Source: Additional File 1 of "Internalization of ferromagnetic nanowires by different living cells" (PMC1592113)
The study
The authors add electrodeposited nickel nanowires (about 20 µm long, 200 nm in diameter) to cultures of three cell types, a mouse osteoblast line, a rat osteosarcoma line and primary marrow stromal cells, and examine how cells and wires interact and whether the wires can be used to separate and manipulate cells with magnets.

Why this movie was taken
It is the time-lapse record of primary marrow stromal cells (from adult rat according to the methods; the discussion says mouse) cultured with nickel nanowires. Single panel, phase contrast, greyscale, no fluorescent marker. The microscope light was set to heat the medium progressively, from 37°C at about 2°C per hour. No magnetic field is mentioned for this movie. The caption gives a total of 18 h and the methods one image every 15 min, but the results text says 12 h; the file has 35 frames, so the frame interval is uncertain. No clock is printed. Printed scale bar 5 µm.

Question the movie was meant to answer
How do marrow stromal cells and nickel nanowires behave together over hours while the medium is gradually warmed?

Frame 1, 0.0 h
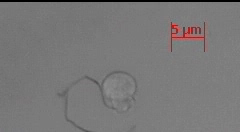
Marrow stromal cells are adherent, migratory cells that normally grip the substrate through integrins, spread by actin-driven protrusion and pull with actomyosin. They can also engulf particles. Nickel wires are ferromagnetic, so they can attract one another and link into chains without any applied field, and a cell that binds one could drag, bend or internalise it. The slow warming adds a second test. Mammalian cells generally mount a heat-shock response a few degrees above 37°C, and sustained exposure beyond about 43°C damages proteins, membranes and the cytoskeleton. If the ramp continued at its stated rate, it would pass that range within a few hours.

At the start, the cell is rounded, with a smooth, taut outline and no visible lamella, so it is not spread. Smaller lobes cluster at one side; they may be blebs, where membrane has lifted from the cortex, or attached small cells or debris. A dark, kinked filament follows the cell's flank down to these lobes and loops away, which suggests contact. It is probably several wires joined end to end, since its angular bends look like joints, although a single bent wire or a thin cell edge remains possible. Rounding could reflect recent plating, division or injury; one frame cannot show viability or uptake.

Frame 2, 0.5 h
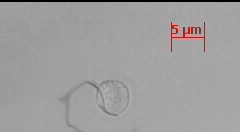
The cell has shifted onto the wire chain rather than merely touching it. It has moved roughly a quarter of its diameter relative to the wire's kink, so the wire now crosses the cell, with a thin crescent of cell on the far side and the wire's end following the lower margin. The chain keeps its bends, so the cell seems to have moved or rolled against a stiff wire without deforming it. Adhesion to the metal with cortical actomyosin contraction could do this, but so could passive rolling. A projection like this cannot separate wire above, below or inside the cell, so uptake remains unproven.

The side lobes are gone, leaving one rounded outline. If they were blebs, actin and myosin probably rebuilt the cortex and pulled them back; detachment or rotation out of view is also possible. The interior looks more granular, though focus may contribute. The stated ramp would add only about 1°C, making heat damage an unlikely cause.

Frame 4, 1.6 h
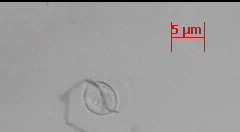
The cell has moved further across the wire chain, mostly in the second half of the interval. It first held nearly the same position, then shifted by over a third of its diameter toward the chain's loop. The wire now crosses near the middle of the cell and its free end reaches the far margin. The chain's kinks hardly moved, so the cell probably gained ground against a fixed wire. Its edge narrows toward the upper kink, perhaps where membrane grips the metal, with actomyosin pulling the cell body along; rolling or drift remains possible. No lamella is clear, so ordinary crawling is not shown, and neither is uptake.

The outline stays smooth, arguing against gross lysis. The stated ramp would give about 40°C, enough in many mammalian cells to begin a heat-shock response, but this movement alone cannot reveal one. By the printed bar the cell is only about 5 µm wide, unusually small for a stromal cell, so the scale or the cell's identity deserves caution.

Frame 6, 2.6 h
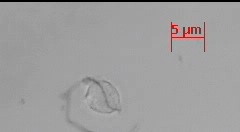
The cell has stopped travelling along the wire and is remodelling its edge instead. The wire still crosses it along nearly the same line and ends at the same margin, and cell and chain shift together only slightly, through shared movement or drift. This fits firm attachment, though not necessarily uptake.

By mid-interval the taut outline fades in places on the side facing the loop, with faint texture just outside it; by the end much of the margin is uneven and angular. The cortex is probably losing its uniform tension as actin pushes out thin ruffles or adhesions form, the first hint of spreading. The upper kink also thickens, perhaps where membrane is wrapping the metal, which would strengthen the earlier idea of a grip there; focus could contribute.

The alternative is heat stress. At the stated rate the medium would be near 42°C, where actin can reorganise and membranes weaken. The cell keeps its size and grainy interior, so collapse or gross lysis is not evident.

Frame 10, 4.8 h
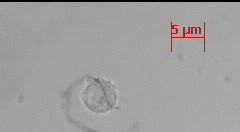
The cell is now giving up its hold on both ends of the wire and contracting into a rounder, rougher body. Small lobes beside the upper kink, probably blebs, appear early and are soon gone. The dark thickening there then retreats down the wire toward the cell body, as expected if membrane gripping the metal is slipping back. By the end the cell is about 5% narrower than at 4.2 h and the wire's free tip projects beyond the margin, so that segment at least is not enclosed. The loop barely moves.

The margin turns jagged late, first on the lower and far sides, then all round, while the interior becomes coarser. Cortical actin is probably contracting unevenly or letting out many small blebs. The interior also darkens, but the loop has been drifting out of focus, so organelle condensation need not be involved. No spreading followed, so my earlier reading of the uneven edge as its first hint now looks unlikely.

Heat injury is possible, since the stated ramp would reach about 46–47°C, but it is not required. In the study's companion recording at physiological conditions, wire-bearing marrow cells also put out small lobes and roughen, then smooth again, within an hour. Nickel, early apoptosis or ordinary blebbing could look similar, and death is not shown.

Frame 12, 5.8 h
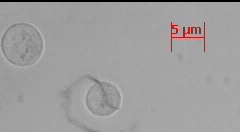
The wire-bound cell recovers a smooth, evenly curved outline, so last interval's roughening was not a one-way collapse. The jagged edge is gone by mid-interval and the interior turns finer. The cell may have rebuilt a continuous, tensioned actin cortex and withdrawn its small protrusions. Alternatively, a damaged cell may have taken up water and pulled its membrane taut, although its diameter grows only about 3%. Smoothness therefore does not prove health, but a heat-injury reading is now weaker. The stated ramp would give about 48–49°C, where active cortical repair is unlikely, so either the medium is cooler or the smoothing is passive.

The cell also slips about a tenth of its diameter away from the upper kink, mostly late in the interval, bringing its margin back out to the wire's tip. The loop stays put, so the body slid or rolled against the metal rather than carrying it.

A second, larger round cell appears nearby only in the last frame. It probably drifted in unattached, perhaps on convection, rather than crawling. Its interior is coarsely clumped, and it does not touch the wire.

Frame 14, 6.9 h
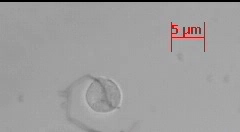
The wire-bound cell stays rounded and intact, and it slips about a tenth of its diameter toward the upper kink, mostly late in the interval. The chain barely moves, so the wire's free tip again projects past the lower margin. This back-and-forth suggests a loose, sliding attachment, with weak cortical pulling or passive rolling both possible; it argues against the firm grip I proposed at 2.6 h. A darker patch and faint line inside the cell now branch from the wire, perhaps clustered organelles or a membrane fold, but this does not show uptake.

The larger round cell is gone by mid-interval. It probably floated away, since another rounded cell also appears briefly by the loop and then leaves. The faint disc left behind could be a lysed ghost, but video-compression residue is likelier.

The stated ramp would give about 51°C. The smooth margin and fine interior do not prove survival, but show no progressive collapse.

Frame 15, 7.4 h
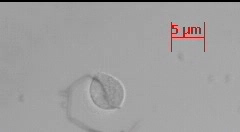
The cell now appears pinned to the wire at two points while its body pulls away from the loop. It shifts about an eighth of its diameter in that direction without coming any nearer to the upper kink, yet the chain hardly moves. The round outline becomes lemon-shaped, with one corner beside the kink and another near the wire's free tip. A freely sliding cell should have stayed round, so membrane probably adheres locally to the metal and cortical tension draws it into corners. That weakens my 6.9 h reading of a loose, sliding attachment. Membrane stuck passively to the wire while medium pushes the body could look the same.

The line that branched from the wire inside the cell has gone, favouring a transient fold or organelle cluster over a second wire. The larger part of the cell, beyond the wire, looks coarser, and its margin bulges faintly and blurs beside the kink, possibly through a small bleb, ruffling, early membrane damage or focus. The stated ramp would give about 52°C, making active pulling doubtful unless the medium is cooler. Uptake remains unproven.

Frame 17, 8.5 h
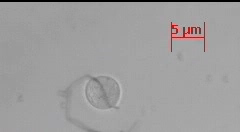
The cell relaxes from its pinned lemon shape back to a sphere and settles back toward the loop by about a fourteenth of its diameter, across the wire rather than along it. This happens in two steps. By mid-interval the body has not moved, but the blurred margin beside the upper kink has become smooth and continuous, while the far side bulges to a blunt corner. Then the bulge rounds up, the body shifts and the wire's tip again projects past the margin.

Surface tension in the membrane and cortex would produce this once a local pull or adhesion near the tip is released. The corners at 7.4 h therefore probably marked reversible attachments rather than permanent pinning, and lasting membrane rupture at the kink now looks unlikely. Active actomyosin contraction and passive recoil remain hard to separate.

Small dark granules near the wire appear briefly, perhaps clustered organelles, and the interior ends finer. The stated ramp would reach about 54°C, normally lethal to mammalian cells if sustained, so either the medium is cooler or a dead cell's shell is rounding passively. Uptake remains unproven.

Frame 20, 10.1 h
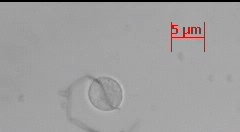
The cell enters a quiet phase, staying a smooth sphere of nearly constant diameter on the wire, with no new corners, blebs or lamella. After a slight lift toward the upper kink, it settles back and ends about a twentieth of its diameter farther from the loop, beyond the small drift it shares with the chain. Less of the wire's free tip now projects past the margin. This fits a weak residual attachment letting the body shift or roll, and needs no crawling.

The dark granules beside the wire fade by mid-interval, leaving finer texture and a diffuse shadow along the wire's lower part. Organelles may have dispersed or the cell may have rotated, though focus could contribute.

The steady outline argues against swelling or fragmentation, but not against death. The stated ramp would reach about 57°C, where mammalian proteins generally denature and a dead cell can stay fixed in shape. A cooler medium would leave survival possible. Uptake remains unproven.

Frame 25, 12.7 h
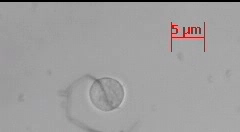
The cell keeps its smooth spherical form but takes another short step across the wire. It holds nearly still until about 11.1 h, then shifts within half an hour and stays there, ending only about a twentieth of its diameter farther from the loop relative to the chain. The wire's hooked tip, which had projected past the lower margin, now almost disappears at the cell edge, and the segment crossing the cell looks straighter. Probably the body rolled or slid over the tip. Wrapping by membrane or the tip tilting out of focus is also possible, so this is not evidence of uptake.

With no lamella or bleb, a partly released adhesion explains the step as well as active pulling does. Diameter is unchanged, so swelling or shrinkage is not evident. The stated ramp would give about 62°C, making passive movement of a dead, heat-fixed cell likely if that temperature was reached.

Another granular round cell passes nearby at 10.6 h and is gone by 11.1 h, again suggesting unattached cells carried by the medium.

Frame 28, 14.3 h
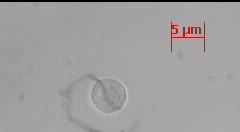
The cell breaks its long quiet phase with an episode of blebbing and distortion, then appears round again. It stays smooth until 13.2 h. By 13.8 h pale, thin-walled lobes bulge beside the upper kink, the opposite margin draws to a blunt point and the interior coarsens with dark granules. By 14.3 h the sphere is restored at nearly its earlier diameter, leaving only faint material at the kink, perhaps a shrinking bleb or shed membrane.

Local detachment of membrane from a contractile cortex, followed by actomyosin repair, would explain this recovery, which resembles the roughening and smoothing at 4.8–5.8 h. Single blebs elsewhere retract in about 1–2 min [PMC4632591], so one frame may sample many blebs rather than one. Passive vesiculation of a damaged membrane is possible, but a rigid, heat-fixed cell should not deform and recover, so my 12.7 h suggestion now looks unlikely. The stated ramp gives about 66°C, so the medium was probably much cooler.

The body ends about a fifteenth of its diameter farther from the upper kink, and the wire's hooked tip now lies just inside its outline. That shift alone can bring cell over the tip, so wrapping need not be involved and uptake remains unproven.

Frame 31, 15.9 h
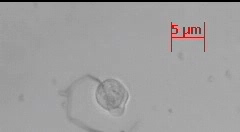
The cell abruptly blebs again, this time beside the wire's tip instead of the upper kink, and its body contracts more than in the 14.3 h account. It stays a smooth sphere through 15.4 h, and the faint material at the kink is gone. By 15.9 h the granular body has narrowed by about 15%, mainly by withdrawing from the side facing the loop, while a clear lobe and a thin pocket of membrane bulge from the far side.

The lobes look almost free of organelles, as expected when contraction drives cytosol under membrane detached from the cortex. The darker, coarser interior fits crowding of organelles into a smaller volume. Apoptotic shrinkage, or coagulating cytoplasm pulling away from its membrane, could look similar; whether the body recovers would help distinguish them.

The wire barely moves, but its lower part and tip are lost among granules and blebs, so uptake remains unproven. The stated ramp would give about 69°C; another sudden contraction makes that harder to believe, though passive collapse is possible.

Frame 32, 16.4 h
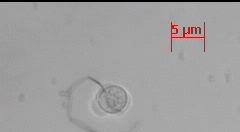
The cell regains a round outline but not its former volume. The clear lobe and thin pocket beside the wire's tip are gone, yet the granular body stays slightly narrower than at 15.9 h, now a compact sphere. Unlike the 14.3 h cycle, recovery is therefore incomplete. Bleb retraction by a contractile cortex could restore the outline, while lasting loss of water or cytoplasm would keep the body small. A faint, wide lobe and a doubled edge now appear on the side facing the loop, probably a new bleb or loosened membrane at another depth, although phase halo and focus contribute.

The body also shifts about a tenth of its diameter away from the upper kink relative to the chain, exposing more wire, which now curves as it meets the cell. A dark arc inside the cell continues that line toward the lower margin. It may be the hooked wire or the edge of condensed cytoplasm, so uptake remains unproven. Persistent shrinkage strengthens the case for injury or apoptosis, without proving death.

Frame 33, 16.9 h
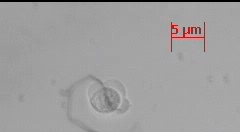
The cell blebs again, more extensively than before, so the compact sphere at 16.4 h was only a pause. Two large, thin-walled lobes now flank the wire where it meets the body, and a smaller, greyer lobe bulges beside the wire's tip. The large lobes look free of organelles, as expected when membrane detaches from the cortex and fills with fluid, while the granular body becomes slightly flattened and darker. The wire runs through the cleft between them, perhaps because membrane is held to the metal there.

The body also moves about a quarter of its diameter toward the loop, while the chain barely shifts, so the wire attachment still allows sliding or rolling. A broad dark band now continues the wire's line through the body, favouring wire, with organelles perhaps gathered along it, over the cytoplasmic edge considered at 16.4 h; uptake remains unproven.

Several large blebs strengthen the case for injury or apoptosis. Contractile blebbing would be implausible at the roughly 71°C the stated ramp implies, although passive membrane ballooning could occur.

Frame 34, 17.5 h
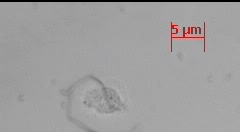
The cell has probably lysed, the first change here that looks like outright death. Within one frame interval its taut, round edge gives way to a ragged, flattened patch of granules, extending farther toward the loop and tapering near the wire's tip. The large blebs are reduced to a faint trace on the far side, which may be leftover membrane or video residue of the earlier bleb. If the plasma membrane ruptured, escaping cytosol would remove both the tension that kept the cell round and much of its phase contrast, leaving organelles and cytoskeletal remnants. Spreading is unlikely, because no lamella forms and the body pales.

The blebs at 16.9 h now look like a prelude to rupture, not a repairable cycle. Heat injury, nickel toxicity or late apoptosis could each end this way, and the stated 72°C remains doubtful because the cell kept changing shape so late.

The chain stays put and its hooked tip now shows clearly among the granules. Remnants still adhere to or lie over the metal, but uptake remains unproven.

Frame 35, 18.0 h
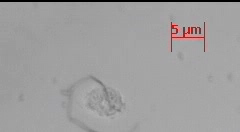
The cell remains a lysed-looking remnant, and nothing in this last interval suggests recovery. The granular patch becomes more compact and rounder, drawing in slightly on the side facing the loop and extending a little at the lower margin, but it regains no taut, continuous edge. Its interior pales and opens into a coarse mesh with a clear gap beside the wire, and the faint bleb trace on the far side disappears. Soluble cytoplasm has probably continued to leak out, leaving organelles and cytoskeleton to settle or recoil passively. Active contraction by a badly injured cell is less likely, though one more frame of rounding cannot exclude it.

The wire now runs clearly through the patch to its hooked tip, supporting wire as the main source of the dark band at 16.9 h. The remnant stays on the metal and the chain hardly moves, so the association outlasts apparent lysis and need not be active. Neither uptake nor the cause of death, whether heat, nickel or apoptosis, can be settled here.

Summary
A marrow stromal cell can bind metal through its membrane and pull with cortical actomyosin, but contact can also be passive. This rounded cell never spread. It moved onto a kinked, probably multi-wire nickel chain by 1.6 h, while the chain barely moved. Its margin roughened by 4.8 h and smoothed by 5.8 h. At 7.4 h it was drawn into corners near two wire contacts, then rounded up by 8.5 h, suggesting local, reversible attachment. It stayed quiet until 13.2 h, blebbed at 13.8 h and was round again by 14.3 h.

After 15.4 h control of shape failed. The body contracted and blebbed at 15.9 h, stayed shrunken at 16.4 h, about 16% narrower than before, and formed large blebs at 16.9 h. By 17.5 h it had probably lysed, and at 18.0 h a granular remnant still lay on the wire. Membrane probably separated from the cortex, reversibly at first, before it ruptured. Heat, nickel and apoptosis remain possible causes.

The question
Partly. One cell and a wire chain stayed associated for nearly the whole record, with the cell shifting or rolling against a nearly stationary chain (0.5–1.6, 7.4–8.5 h). The association outlasted apparent lysis (17.5–18.0 h). A projected image cannot show whether the wire was engulfed, and the tip was exposed at 4.8 and 8.5 h.

The effect of warming is unresolved, without a temperature reading or a matched unheated control. The study's companion recording, an hour of magnetic manipulation at physiological conditions, shows wire-bearing marrow cells that put out small lobes, roughen and smooth again, so such changes alone do not report heat. It is too short to say whether unheated cells would also lyse. The stated ramp gives about 73°C at 18 h, but about 61°C over 12 h, or about 54°C if the 35 frames were 15 min apart. Late deformation makes the highest value doubtful. The movie shows eventual death-like failure, not its cause.

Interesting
1. Several blebs arose beside wire contacts: the upper kink (13.8 h), the tip (15.9 h) and both flanks (16.9 h). The wire may weaken membrane–cortex attachment locally. Confidence is low: this is one cell, a pale lobe at 16.4 h lay away from the visible contacts, and single blebs elsewhere retract in 1–2 min [PMC4632591], so most were probably missed between frames. Test with faster imaging, membrane and actin reporters, myosin inhibition, and inert-coated or absent wires at measured temperatures.

2. The remnant stayed on the wire after apparent lysis. Adhesion may need no living cell, so magnetic separation could also collect dead cells. Confidence is moderate for retention, low for the mechanism. Compare magnetic recovery of live and killed cells using a viability dye.

3. By the printed bar, the cell is about 5 µm wide, as in the companion recording, and chain segments between bends are about 3–5 µm. Suspended human adipose stromal cells average about 20 µm [PMC9803822] and the wires should be 20 µm. A bar about four-fold too small would bring both nearer to expectation; otherwise the wires bent or broke and the cell is not a typical stromal cell. Confidence is moderate that something is inconsistent. Recalibrate with a stage micrometer, image the wires by electron microscopy and stain lineage markers.

